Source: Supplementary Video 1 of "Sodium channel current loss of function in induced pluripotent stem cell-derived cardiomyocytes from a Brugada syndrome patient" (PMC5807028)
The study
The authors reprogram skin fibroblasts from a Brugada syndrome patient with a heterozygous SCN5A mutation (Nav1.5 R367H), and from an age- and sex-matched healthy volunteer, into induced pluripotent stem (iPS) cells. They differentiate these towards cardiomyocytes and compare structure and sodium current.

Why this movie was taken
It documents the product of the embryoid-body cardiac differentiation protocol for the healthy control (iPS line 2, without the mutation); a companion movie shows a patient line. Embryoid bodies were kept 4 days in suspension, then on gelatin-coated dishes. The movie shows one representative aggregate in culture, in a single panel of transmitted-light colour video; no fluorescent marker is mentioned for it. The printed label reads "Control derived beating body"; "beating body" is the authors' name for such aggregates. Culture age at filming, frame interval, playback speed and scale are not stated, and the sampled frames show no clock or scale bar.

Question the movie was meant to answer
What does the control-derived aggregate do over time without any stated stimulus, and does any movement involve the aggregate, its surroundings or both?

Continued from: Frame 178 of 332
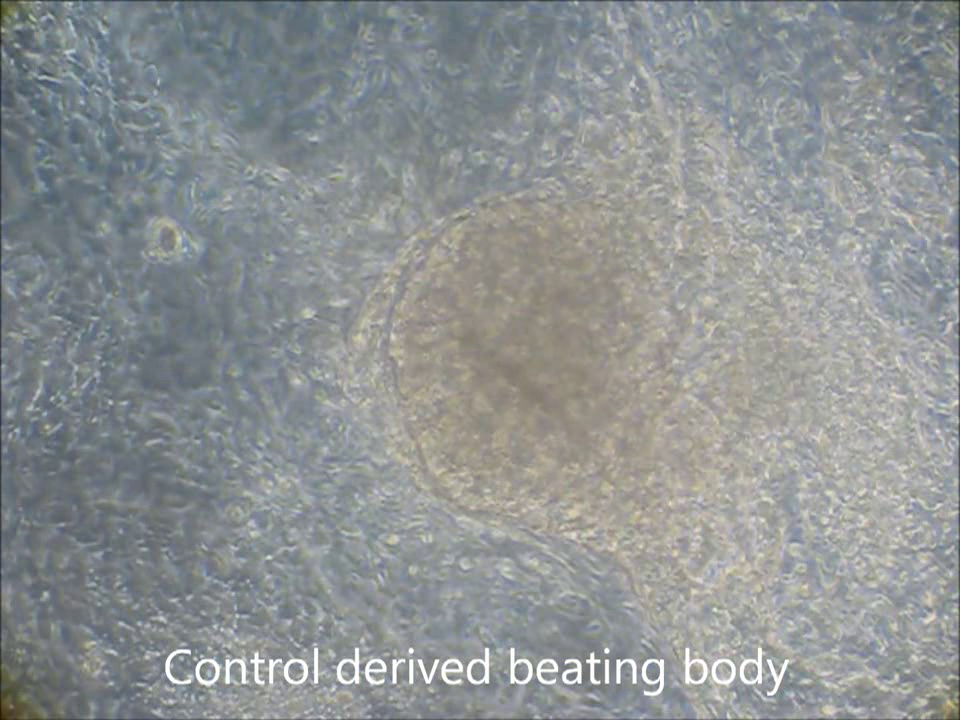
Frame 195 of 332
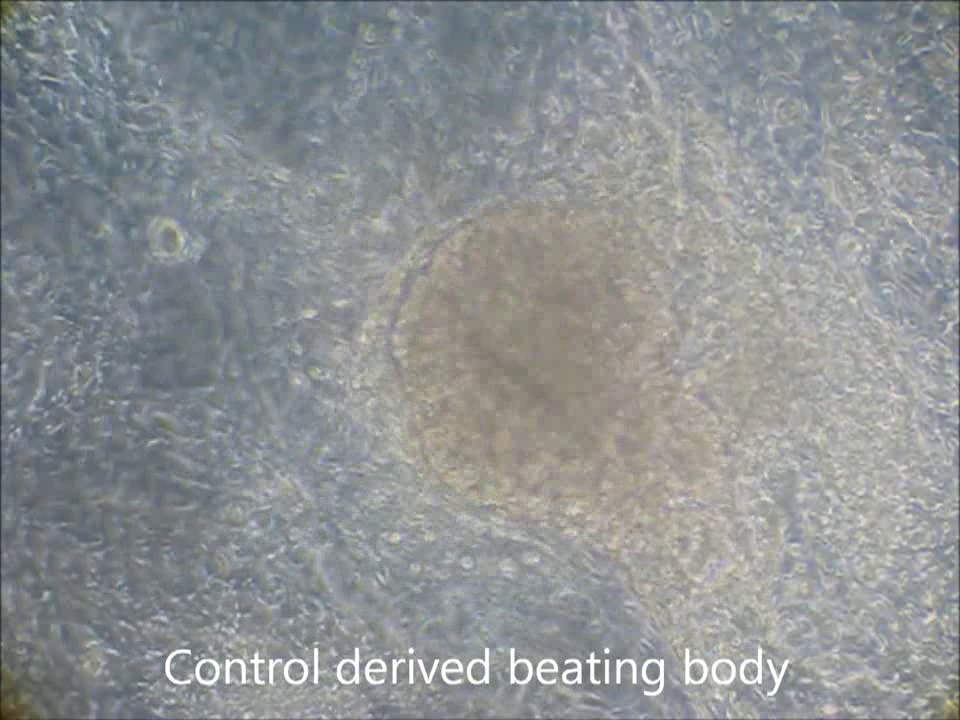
The aggregate fires its fifth beat, still with no stated stimulus, and has relaxed most of the way from it. After a short rest, the core becomes dense and the curved margin is pulled in and scalloped within one sampling step. The tissue holds briefly, then recoils. This beat follows the fourth by 44 frames, the same spacing as before, so a single steady pacemaker remains the likeliest driver.

At peak, fine radial streaks cross the paler zone between core and margin. Core and margin move together without separating, so the streaks are probably folds or aligned cells made easier to see, and need not be tissue pulled taut.

Relaxation is close to simultaneous around the mound: the curved margin and the thick sheet each have roughly a fifth of their excursion left. The sheet side keeps a distinct notched edge, but that is a junction where tissue from both sides converges, not a region releasing late. The distant rounded structure still has about a quarter of its shift toward the mound to recover.

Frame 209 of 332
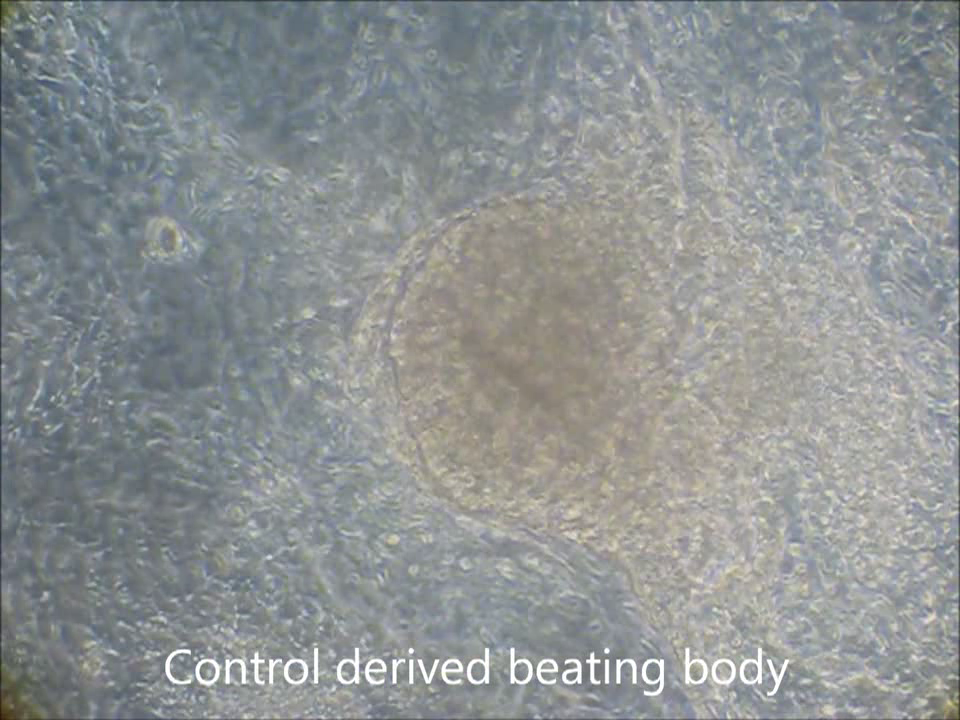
The aggregate completes its fifth relaxation and approaches rest, with no sixth beat here. The curved margin creeps outward, the layered rim opens beside it, and the core becomes paler as the tissue spreads. This slow tail matches the earlier beats, so repeated twitching has caused no visible loss of recoil.

The side facing the thick sheet keeps a distinct edge for roughly the first half of the interval, although the tissue there has returned at least as early as the curved margin. The edge softens together with the last darkening of the core and a faint notch remains at rest. It therefore probably marks a standing junction seen beside still-thickened tissue, with no sign of slower calcium decay or recoil on that side.

The radial streaks near the curved margin fade but do not vanish, so they probably include standing tissue folds or aligned cells. The distant rounded structure eases slightly away from the mound, finishing its return along with it.

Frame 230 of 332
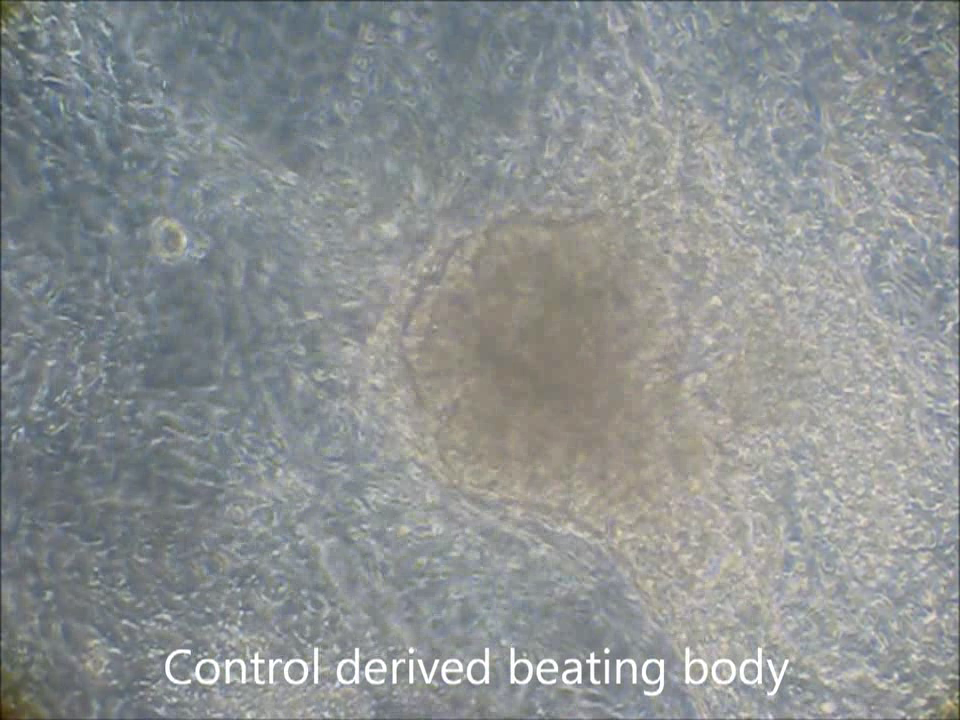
The aggregate fires its sixth beat after lying almost motionless for most of this interval. Between one sampled view and the next, the core becomes dense, the curved margin is pulled in along its whole length, and the side facing the thick sheet regains its edge. No recoil has begun, so calcium is probably still high and cross-bridges are cycling. This beat again follows the previous one by 44 frames, so the pacemaker is neither slowing nor wavering visibly.

Margins on opposite sides move toward the interior together, as expected if coupled cells throughout the core shorten nearly at once. The notched far edge itself shifts little, while the mound moves toward it from one side and the thick sheet from the other. Contraction therefore converges on that junction, and some sheet tissue may take part in it.

The radial streaks near the curved margin stayed visible throughout the rest, supporting standing folds or aligned cells. The distant rounded structure again shifts about half as far as the margin without changing its own shape.

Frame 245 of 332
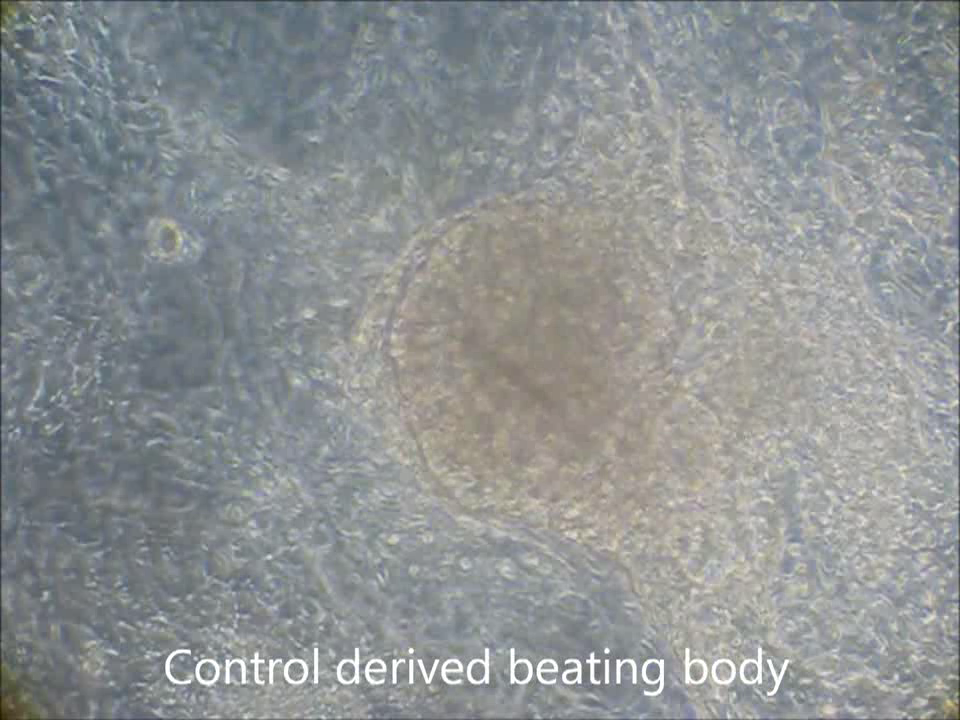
The aggregate holds its sixth contraction briefly, then relaxes almost to rest. The core stays dense and the curved margin drawn in for about the first third of the interval. The margin then moves outward quickly and slows to a creep as it smooths. The same plateau and front-loaded recoil followed the fourth beat, so calcium probably stays high for a similar time in each twitch before falling enough for cross-bridges to detach.

The thick sheet begins to return with the mound, reaching its half-way point about a frame before the curved margin does. The notched edge and its streaks fade as the core thins. The two sides thus relax together to within about a frame, as expected if they share one electrical and calcium cycle, or if the mound simply releases the sheet.

The oblique band remains faintly visible within the contracted core and sharpens as it thins, so it is masked at peak and a persistent thick strip or fold is likeliest. The distant rounded structure returns outward over the same few frames as the margin.

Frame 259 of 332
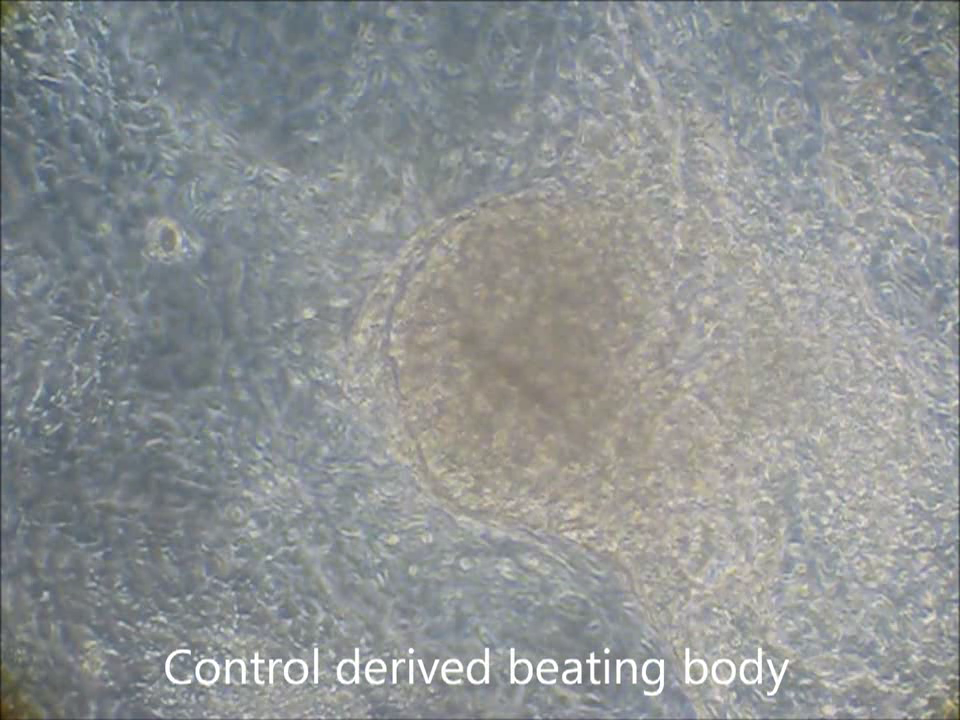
The aggregate finishes its sixth relaxation and rests, with no seventh beat in this interval. The last tension drains away early: the curved margin eases slightly outward, the layered rim opens beside it and the edge facing the thick sheet dissolves into that sheet, after which the tissue hardly moves. Calcium has probably fallen too low to sustain cross-bridge cycling, leaving only slow elastic recoil of matrix and neighbouring cells.

The oblique band stays distinct in the resting core, again favouring a persistent thick strip or fold.

The distant rounded structure and the elongated cells around it keep their positions and shapes; that area changes mainly in brightness and sharpness, which is a camera effect. With the mound quiet, the outgrowth is quiet too. Its movement is locked to the mound, whether it is borrowed or its cells are triggered by the same signal. At the 44-frame spacing, the next beat should follow in about fourteen frames.

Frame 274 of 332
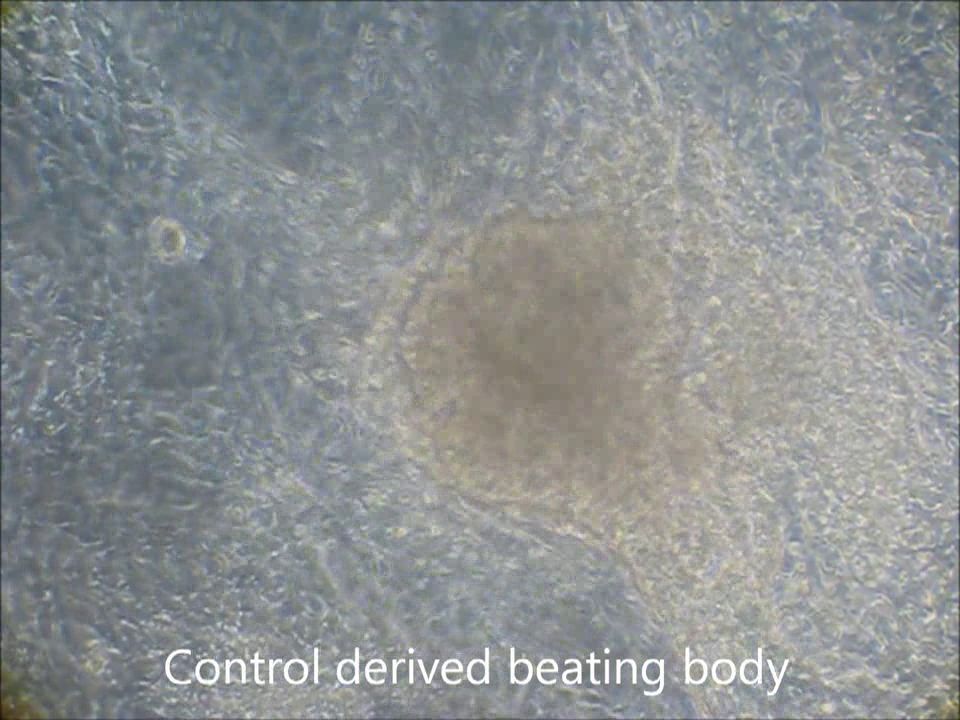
The aggregate fires its seventh beat, again after a nearly motionless rest and with no stated stimulus. Within one sampling step the core becomes dense, the curved margin is pulled inward and the mound draws into a compact mass. The beat follows the sixth by 44 frames, as predicted, so one stable pacemaker still probably drives the coupled tissue.

Contraction is very recent, and calcium has probably just risen to engage cross-bridges. The curved margin has covered about three-quarters of its excursion. The flank of the mound that borders the darker outgrowth, between the curved margin and the sheet, is slightly ahead at about nine-tenths. The difference is a fraction of a frame and could reflect local loading as easily as activation order, so no wave can be read from it.

The oblique band is largely masked by the denser core, as before. The distant rounded structure is also about three-quarters of the way through its shift toward the mound, keeping pace with the curved margin, while the nearer outgrowth patch stays almost in place.

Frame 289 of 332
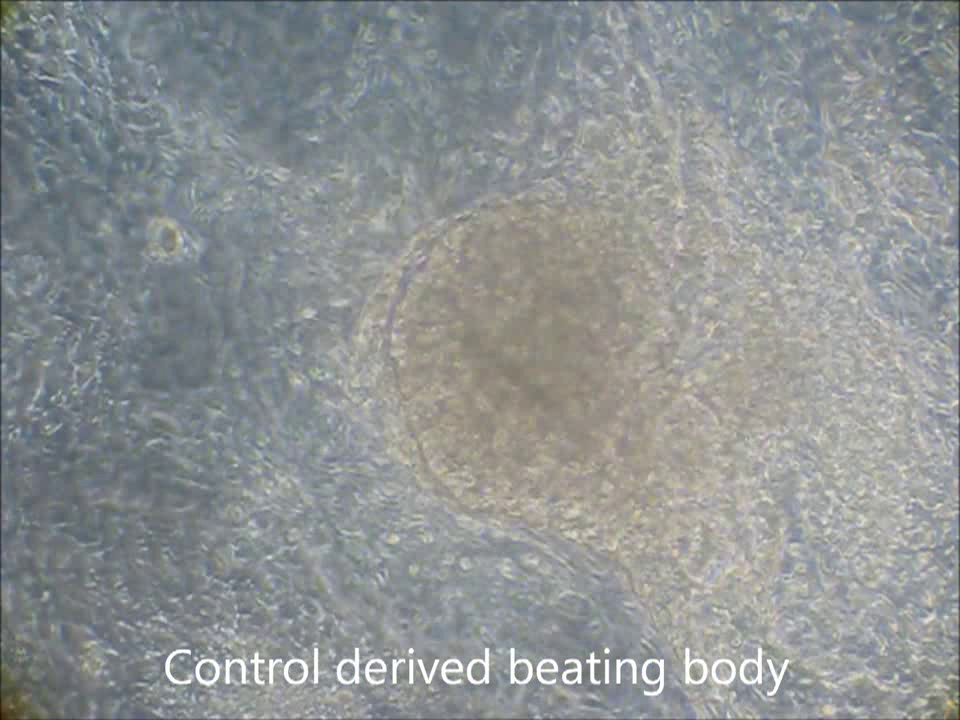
The aggregate completes its seventh twitch and has relaxed almost to rest. It first tightens a little further, and the core facing the thick sheet gains a sharper, notched edge, so the previous view caught the twitch just before its peak. After a brief hold, the curved margin moves outward quickly and then creeps, as after earlier beats. Calcium reuptake and extrusion are probably winning again, letting cross-bridges detach while stretched matrix helps re-extend the tissue.

The sheet side returns as early as the curved margin, if anything about half a frame sooner. Its notched edge stays visible into the recoil because the core beside it is still thickened, then softens. Nothing here points to slower calcium decay or stiffer tissue on that side.

The oblique band, masked at peak, regains its contrast as the core spreads, again fitting a persistently thick strip or fold. The distant rounded structure returns outward with the mound, following the same quick start and slow tail.

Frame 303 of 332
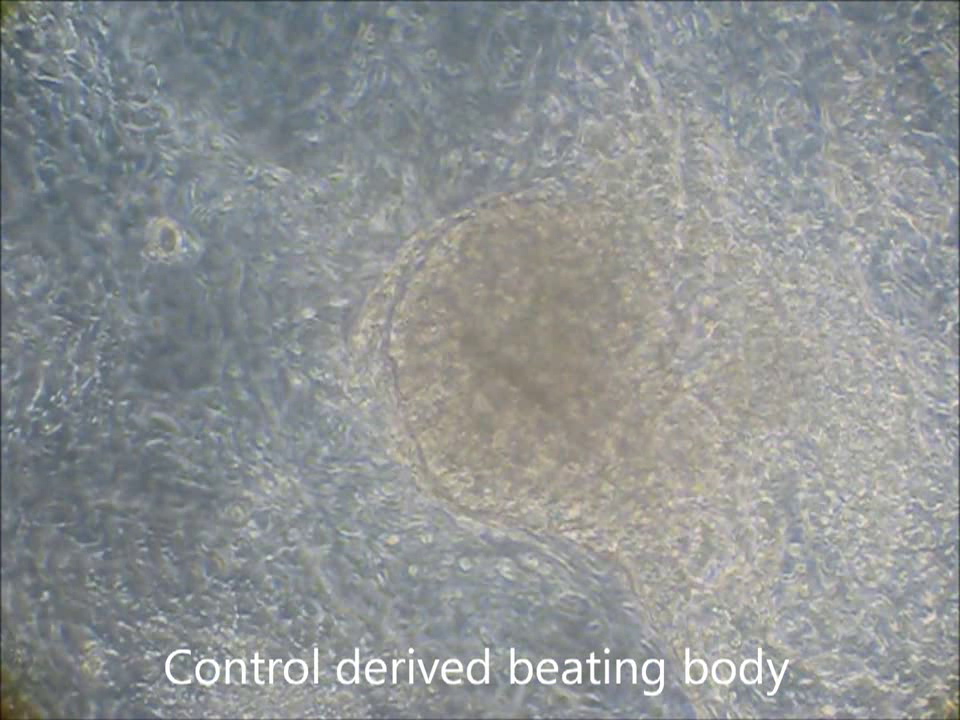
The aggregate completes its seventh relaxation and rests, with no eighth beat in this interval. Its curved margin eases outward only slightly, the layered rim opens a little beside it, and the core thins as its edge facing the thick sheet blends away. Most of this comes early, after which the tissue hardly moves, so the last cross-bridge tension and stretched matrix have probably almost finished recoiling. After seven twitches the mound still returns to much the same outline, with no sign of fatigue, detachment or accumulating contracture over this recording.

The oblique band remains clear in the resting core, again fitting a persistent thick strip or fold that contraction only hides.

The distant rounded structure and the elongated cells around it keep their positions and shapes while the mound is quiet, so this outgrowth still shows no rhythm of its own. If the pacemaker holds its 44-frame spacing, the next beat should come in about fourteen frames.

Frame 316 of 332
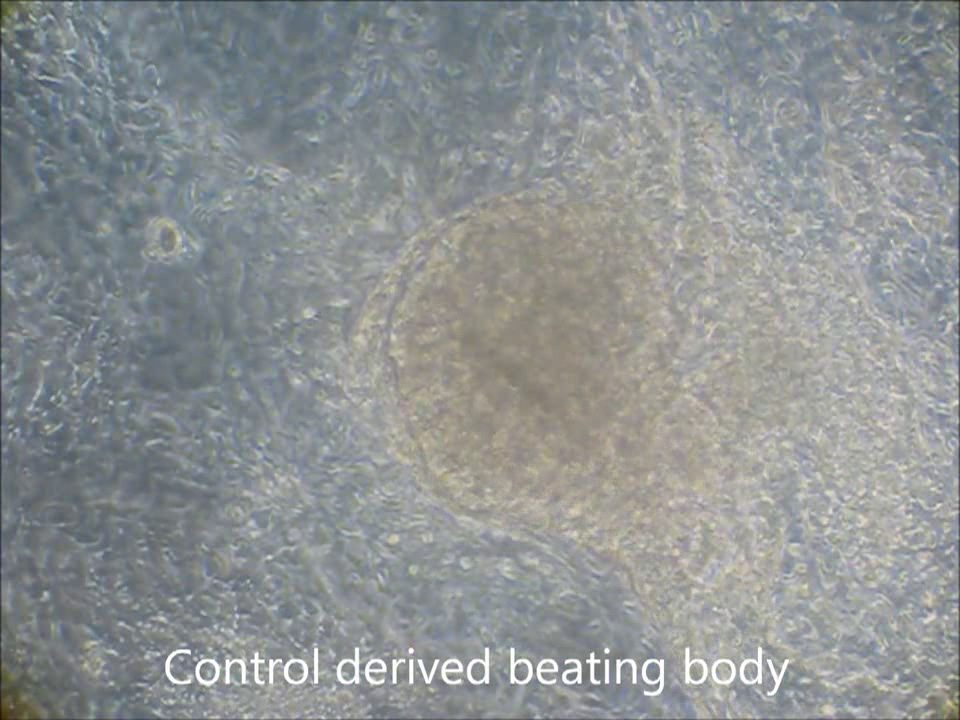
The aggregate rests for nearly all of this interval, then starts its eighth beat in the last sampled view. The thick sheet has already covered about a sixth of its small excursion, while the curved margin has covered only a few per cent and the distant rounded structure less still. The local blur over the mound is therefore tissue starting to move. Calcium is probably only now rising and the first cross-bridges engaging.

The onset comes 44 frames after the seventh, as expected of one steady pacemaker. The sheet also led the curved margin by a fraction of a frame at earlier onsets, so activation or early shortening may begin on that side. The outgrowth patch beside the margin starts early too, however, and areas that move little may simply reach their limit sooner, so a direction of spread cannot be traced.

The rounded structure lags the margin slightly. That fits traction arriving through the outgrowth, but also a conducted signal triggering cells there a little later.

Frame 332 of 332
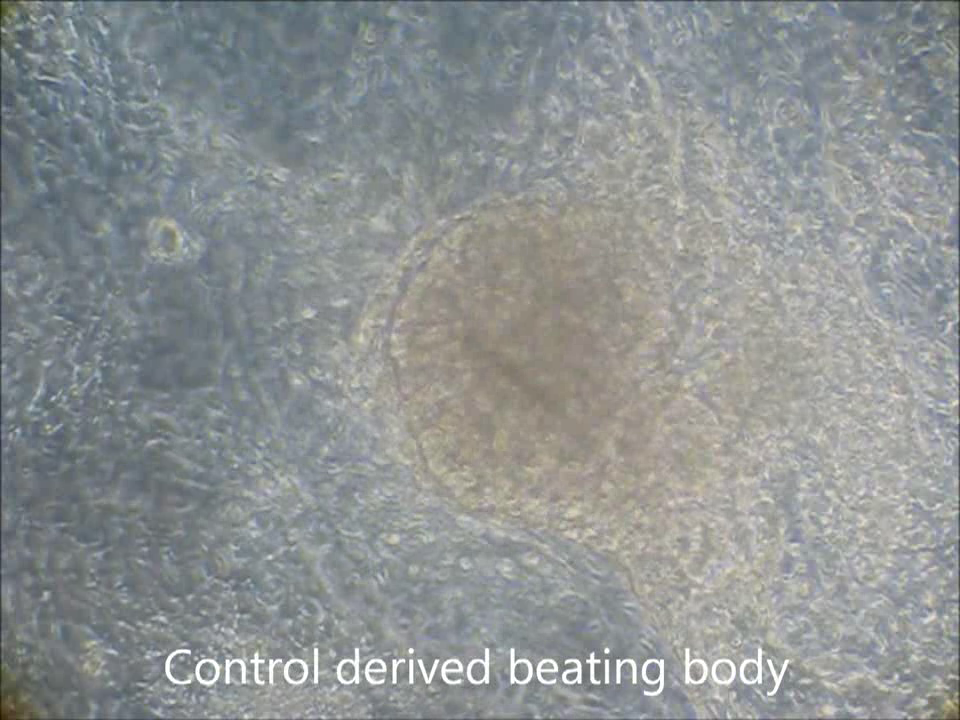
The aggregate completes its eighth beat and has nearly relaxed, which confirms that the faint change in my last note was the onset of a twitch. The core abruptly densens and the curved margin is pulled in, held briefly, then recoils quickly before creeping, probably as calcium rises, stays high and is cleared again. Radial streaks near the margin stand out during recoil. The notched edge facing the thick sheet is still visible, but the sheet has returned as early as the margin.

Eight beats, about 44 frames apart with no stated stimulus, show spontaneous, very regular contraction that is fully reversible over this recording. A dominant pacemaker in coupled cardiomyocytes is the likeliest driver. The thick core shortens most clearly, and the rim follows it. The distant rounded structure again moves about half as far as the margin, with a nearly still patch between them, as in every beat. The surroundings are clearly involved, but whether they are pulled around an anchored patch or contain contractile cells of their own stays open. Voltage, calcium and sodium current remain unmeasured here, so beating alone says nothing about Nav1.5 function.

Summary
The embryoid body is a thick, multilayered mound attached to thinner outgrowth on one side and a thick sheet on the other. It twitched eight times with no stated stimulus, with onsets near frames 10, 52, 96, 140, 185, 229, 272 and 316. After a first interval of about 43 frames, every interval was 44 frames to within about a quarter of a frame.

In each beat the core densened and the curved margin was pulled in within two or three frames. It stayed more than half shortened for about eight frames, recoiled quickly, crept back and rested for most of the cycle. The mound narrowed by about a tenth between its two flanks, while the thick sheet moved the opposite way, so motion converged on the junction between them. Probably, pacemaker depolarisation spreads through gap junctions, calcium engages sarcomeres, then calcium clearance and elastic recoil restore length. The resting outline at frames 92, 178 and 259 closely matches frame 1 apart from a slight early drift of the whole field, so contraction was reversible without visible fatigue. Frame 332 catches the eighth beat still relaxing. Rate in real time is unknown.

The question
The control aggregate contracts spontaneously and regularly, and both it and its surroundings move. The movie answers this clearly, as shown by the eight onsets and the rests between them. The rim moves almost as far as the curved margin and the thick sheet moves about a third as far. The distant rounded structure moves about half as far in every beat, and the outgrowth beyond it moves too.

It does not settle whether the surroundings contract themselves. No outgrowth twitched while the mound rested, and outgrowth movement rises and falls with the mound's. That fits passive pulling, but also contraction triggered by the same signal. Sodium current, voltage and cell identity are not shown.

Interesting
First, the intervals are strikingly equal. This could mean that one dominant pacemaker entrains the tissue. I am confident of the regularity in this short clip, less so of the cause. Longer recordings, voltage-dye mapping and the HCN blocker ivabradine would test it.

Second, a patch of outgrowth between the mound and the rounded structure hardly moves, although tissue on both sides of it shifts toward the mound's core. The outgrowth is therefore compressed just beyond the patch in every beat. Traction could pass around an anchored patch, since a neighbouring strip shows movement that fades gradually with distance; the patch could lie at another depth; or a second group of cardiomyocytes could contract there in step. Fibroblasts can link cardiomyocyte groups electrically, though such groups sometimes lose synchrony (PMC3123623). The pattern is certain, its cause is not. Troponin staining, calcium imaging and cutting the outgrowth free would decide.

Third, the thick sheet starts and releases a fraction of a frame before the curved margin. Activation may begin on that side, or tissue that moves little may simply reach its limit sooner. The lead is small but repeated; the cause is a guess. Much faster imaging of calcium or voltage would show the direction of spread.

